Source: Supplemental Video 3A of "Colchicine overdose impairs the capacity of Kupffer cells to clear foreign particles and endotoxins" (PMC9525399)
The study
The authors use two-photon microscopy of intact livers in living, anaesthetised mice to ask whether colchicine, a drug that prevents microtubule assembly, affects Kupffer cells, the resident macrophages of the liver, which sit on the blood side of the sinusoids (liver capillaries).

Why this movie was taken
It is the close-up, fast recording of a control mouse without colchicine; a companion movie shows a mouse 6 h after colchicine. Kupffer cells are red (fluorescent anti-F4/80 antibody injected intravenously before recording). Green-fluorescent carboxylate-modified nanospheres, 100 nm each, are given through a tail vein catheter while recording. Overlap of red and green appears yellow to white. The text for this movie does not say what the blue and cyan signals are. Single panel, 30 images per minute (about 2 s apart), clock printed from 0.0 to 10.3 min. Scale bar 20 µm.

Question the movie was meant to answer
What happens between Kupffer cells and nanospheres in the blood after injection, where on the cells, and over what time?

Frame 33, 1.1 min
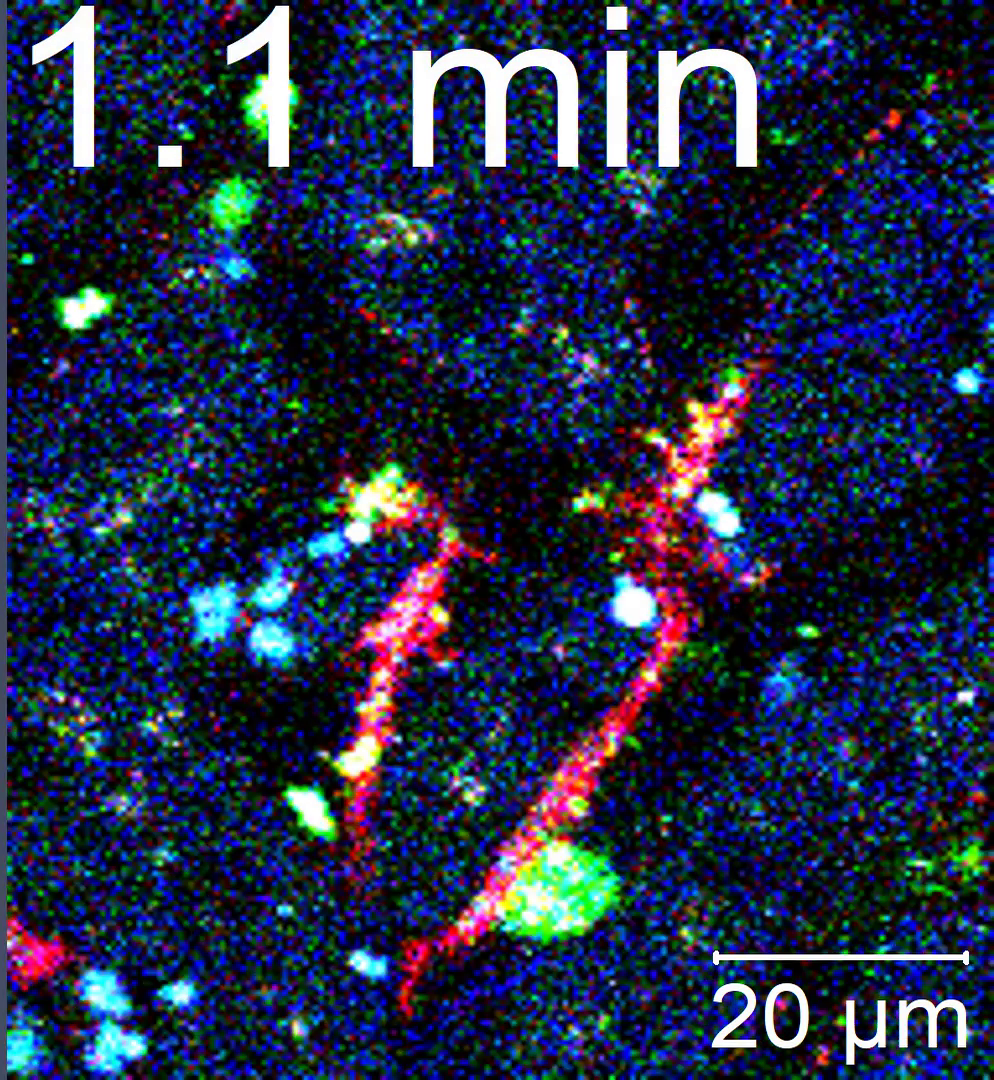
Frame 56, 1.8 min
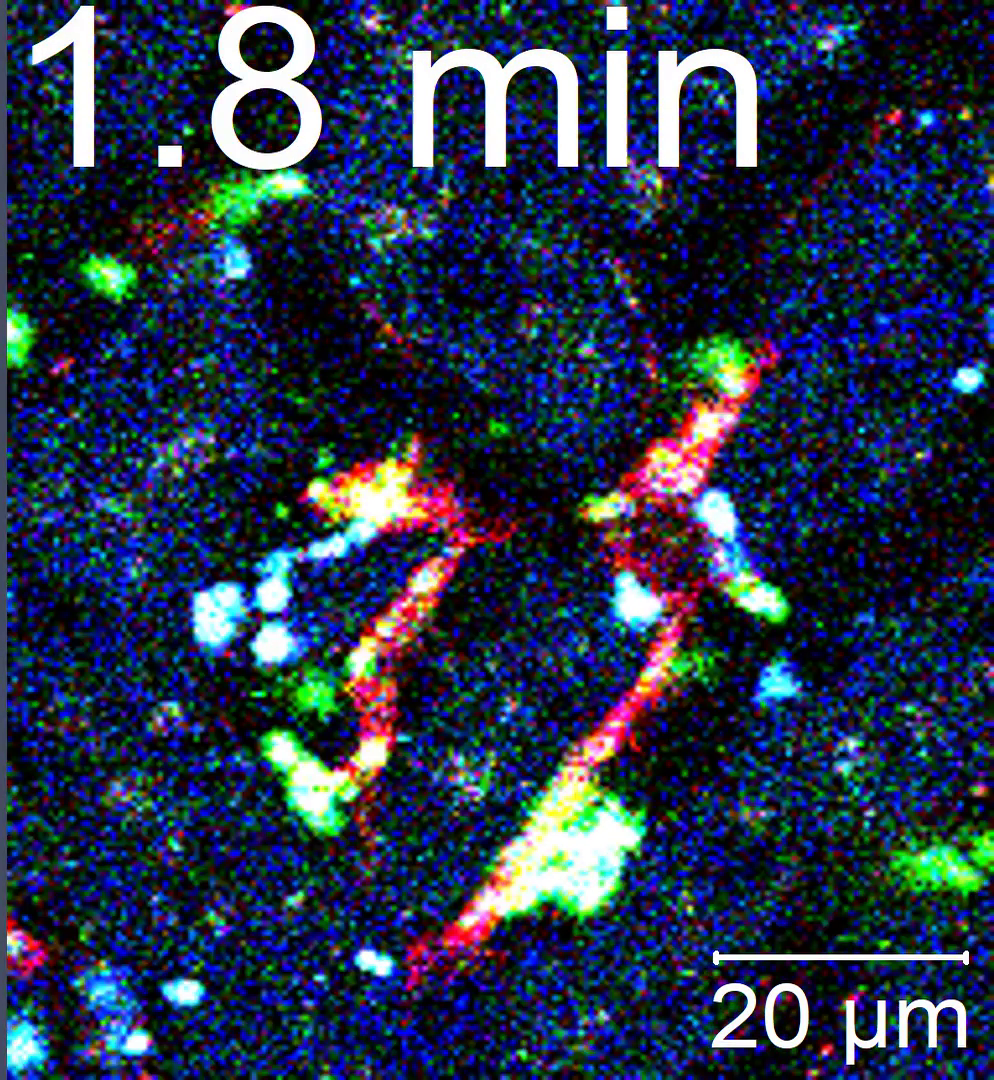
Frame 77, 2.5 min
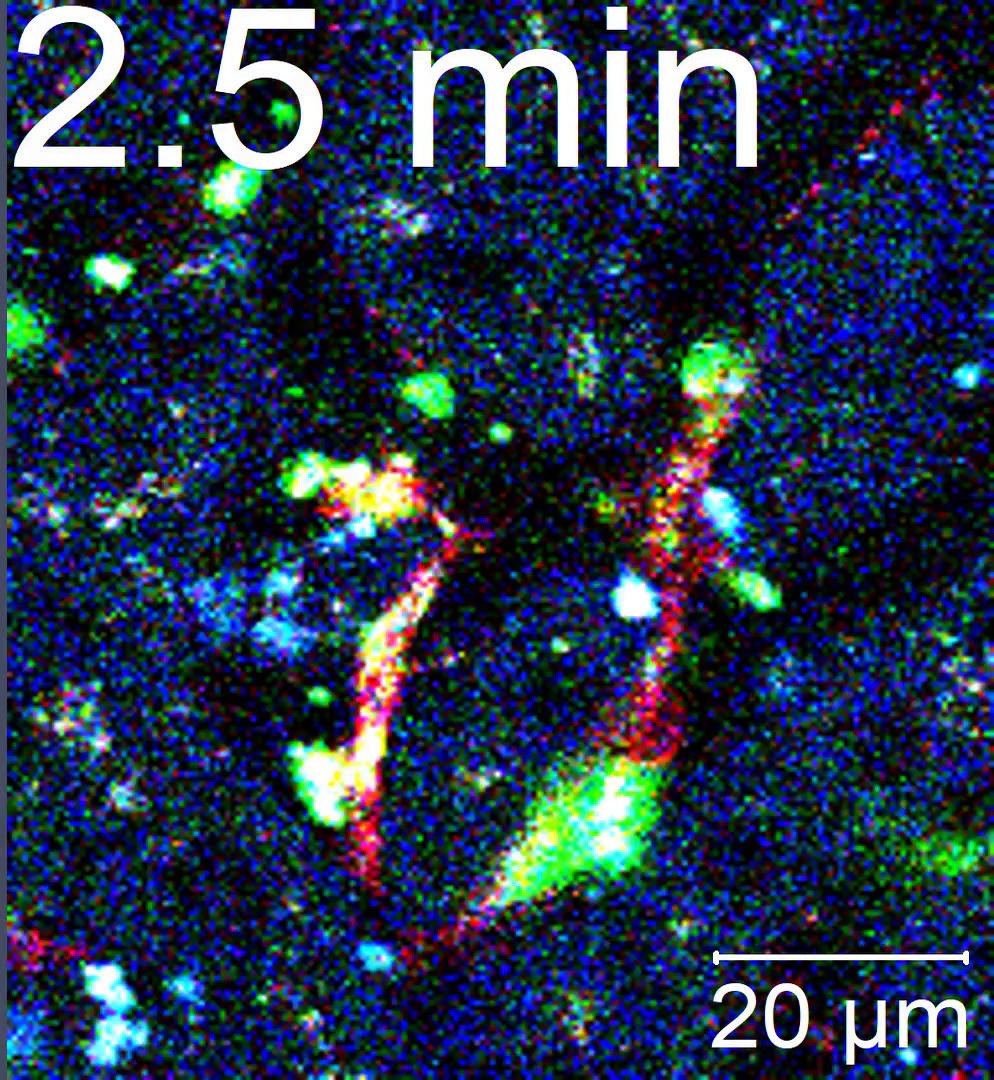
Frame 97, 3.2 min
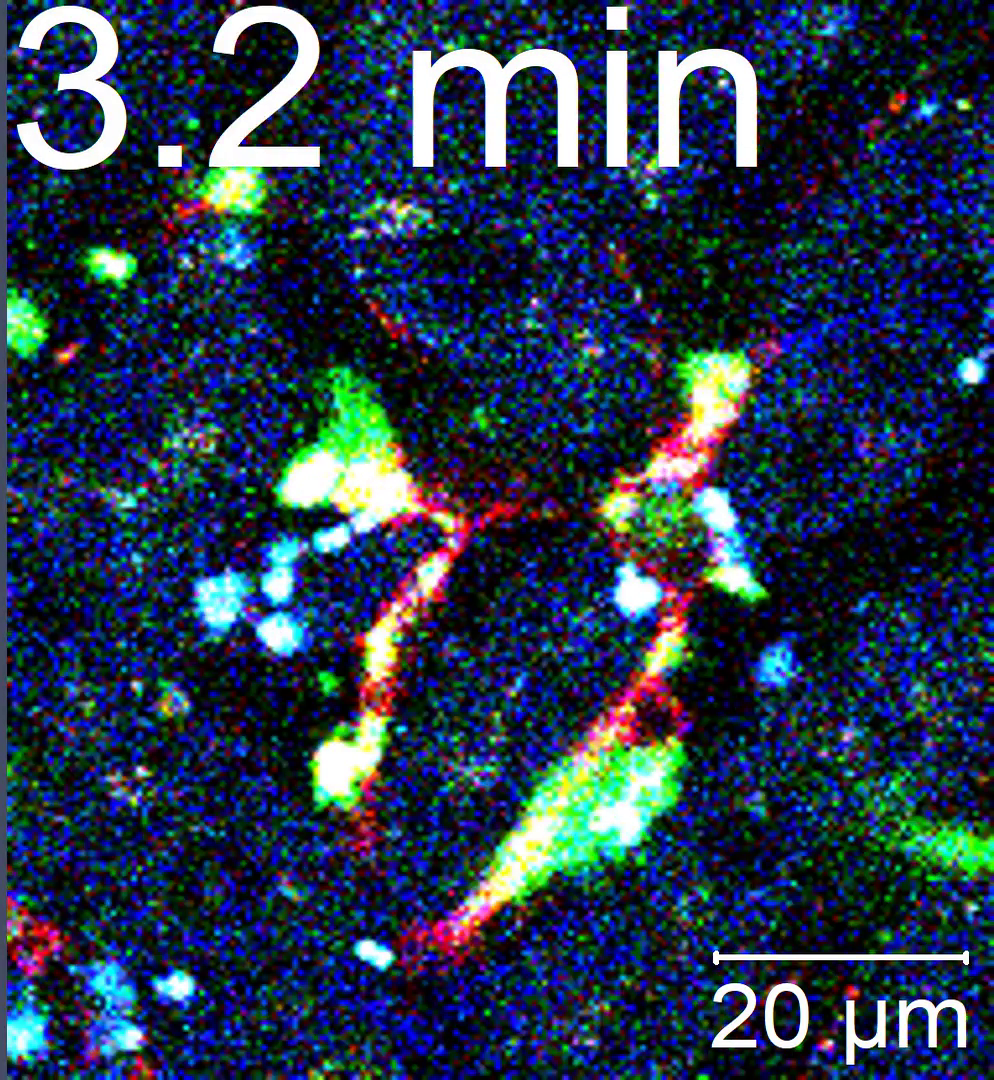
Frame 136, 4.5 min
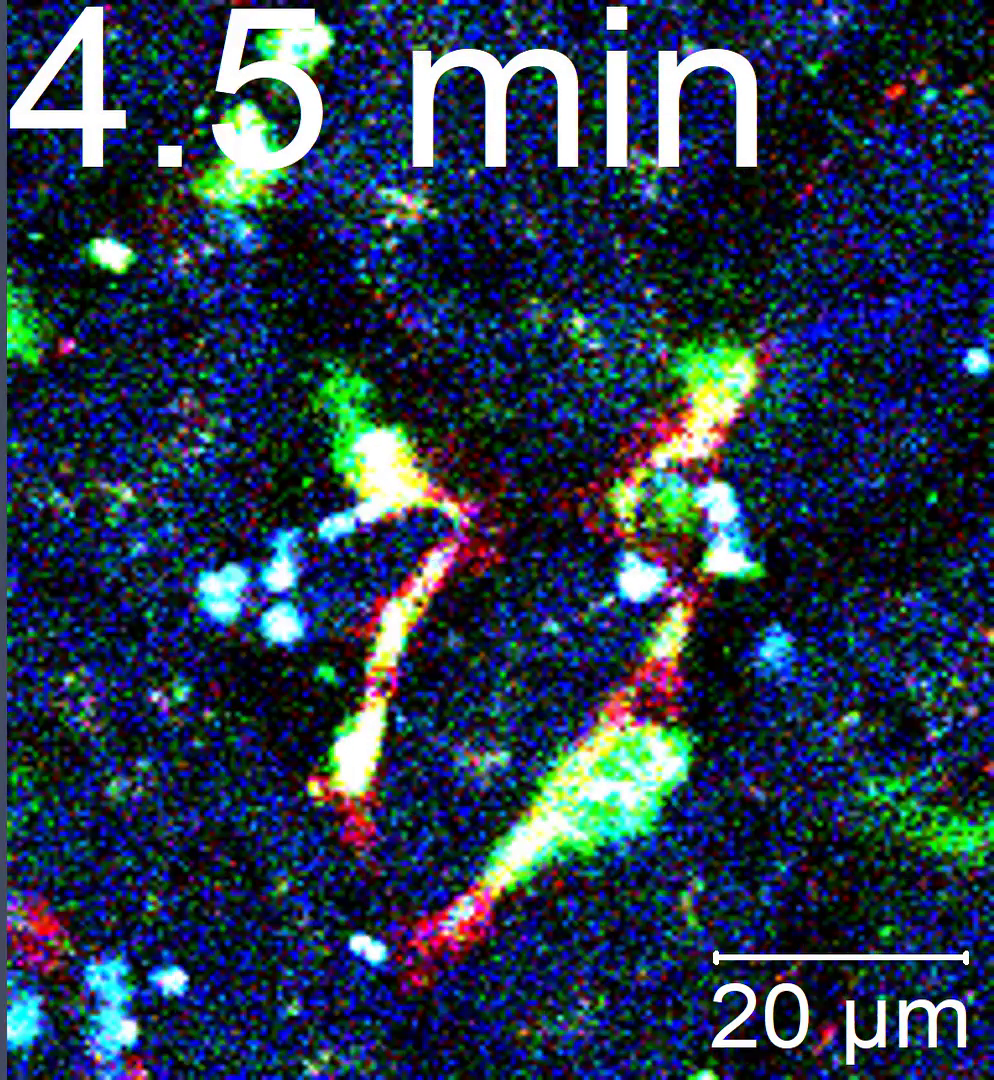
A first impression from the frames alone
A lobed mass becomes a smooth body with an internal dim pocket. Frames: the body appears within seconds around 1.0-1.1 min, is lobed and very bright until about 2.1 min, then has a smooth spindle or dome outline with a patchy interior and a dim pocket, seen at 5.6-7.1 min and again at 8.8-9.7 min. It has little F4/80 except along the shaft. Inference: an aggregate may be wrapped into a macrophage bulge, or a particle-loaded leukocyte may have arrested and spread, with the pocket as nucleus or vacuole, or an endothelial cell may carry the label. An arrested leukocyte would mean that particles reach the Kupffer cell on another cell.

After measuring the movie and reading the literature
Liver macrophage gradually smooths a captured particle clump
In one mouse liver, one clump of injected particles held by one macrophage became a smoother body with dim holes; this most likely is the slow uptake the authors describe, although the movie cannot show whether the clump is inside or outside the cell.

Kupffer cells must deal with particle clumps wider than their own processes. Here one cell catches such a clump, and the first reader asked whether the later smooth body with a dim pocket could be a leukocyte. The deciding tests, a z-stack with membrane, nuclear and leukocyte markers, cannot be run on this movie. What follows concerns one body in one mouse.

The body is real but did not arrive whole. A small green seed sits on the shaft from frame 21; a second mass lands at frames 32-37, raising the area from 30 to 97 µm2 in about 12 s. The outline then becomes less rough (1.08 to 0.76 px, later 0.80-0.86), although solidity does not improve. The body lengthens. A dim pocket persists near one place from about frame 134 to 222; shallower holes exist from the first minute.

Green is clipped. In brighter clumps off the cell, red and blue follow each other, so the white lattice is probably particle signal spilling over and the pocket a particle-poor gap. The match is imperfect: the body's correlation is lower, and dim clumps vary widely. Two of two measured passing clumps in the colchicine movie also have dim interiors, though both were moving and one overlay a cell. A third clump, in the main movie, deforms and leaves within seconds. A nucleus is therefore not required, but a leukocyte is not excluded.

Focus limits the later story. The pocket exists between the two focus shifts, but the lattice vanishes exactly when focus is restored at about frame 227, so that loss may be a change of slice.

The likeliest account is the authors' own: capture, then slow uptake. Their Fig. 6 shows this body at four times. The shaft turns green, but its blue signal does not rise consistently and the body's blue total stays level, so transfer into the shaft is not demonstrated. The other control movie shows clumps becoming continuous green cells by eye, with a falling contour measure in three of five boxes. Neither colchicine movie shows a comparable large smooth body, although one cell in 3B gains some green.

The Discussion says the outside fraction shrinks until fully transferred. This body shows no net loss of projected area (about 75 to 87 µm2), yet ends 17% below its peak. That is a modest discrepancy at one site, not evidence for a different mechanism. The observation is partly confirmed, wrapping is plausible but unproven, and novelty is low.

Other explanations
Aggregate held outside, packing or loosening without uptake: about 23%. For: no net area loss, no resolvable F4/80 rim. Against: adjoining shaft becomes green; similar large smooth bodies not seen in 2 of 2 colchicine movies. 
Particle-loaded leukocyte that arrested and spread, pocket as nucleus: about 9%. For: about 10-12 µm size, later smooth outline, a pocket that deepens and stays near one place for about 3 min. Against: two-step arrival, multiple holes from the first minute. No leukocyte or nuclear marker, so not excluded. 
Endothelial cell carrying the label: about 2%; the body lands within seconds and projects into the lumen. 
Focus or display artefact alone: about 1% for the body, much higher for the lattice loss at f231 and for how clear the pocket looks at f204-222.

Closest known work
PMC9525399 (source, opened): nearest; same event and same body. Left as new: only the measured outline, holes and area of this one body. 
PMC6783440 (opened): Kupffer cells catch flowing yeast, more than 90% intracellular by 15 min; same order of capture then engulfment, but discrete yeast and an inside/outside dye test that is lacking here. 
PMC4813320 (search listing only): macrophages degrade aggregated LDL in convoluted extracellular compartments; an analogue for a persisting compartmented body, different cargo and setting. 
PMC7797696 (search listing only): intravital Kupffer cell lipid clearance; not compared.

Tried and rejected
Direct green texture: rejected, clipped. Shaft box of a check: not on the shaft early, so its rise is unused; the tissue-registered test did not show clean transfer from body to shaft. Whole-mask solidity: mixed in the shaft. Solidity without shaft: no improvement with time. Lattice loss at f231 as biology: not claimed, coincides with a focus step. Pocket as a focus effect alone: rejected for f134-200, between the shifts. In a check several listed objects are clock digits, scale text, droplets or on-cell signal; only off-cell clumps were used. In a check the passing clump at f53-54 merges with static bright spots, so only f52 and f90 are counted. Contour test in movie 2A: 2 of 5 boxes did not follow. The later dim spot (f262-302) is not claimed to be the same pocket. A red ring with a dark centre beside the body (f77-125) was not explained.

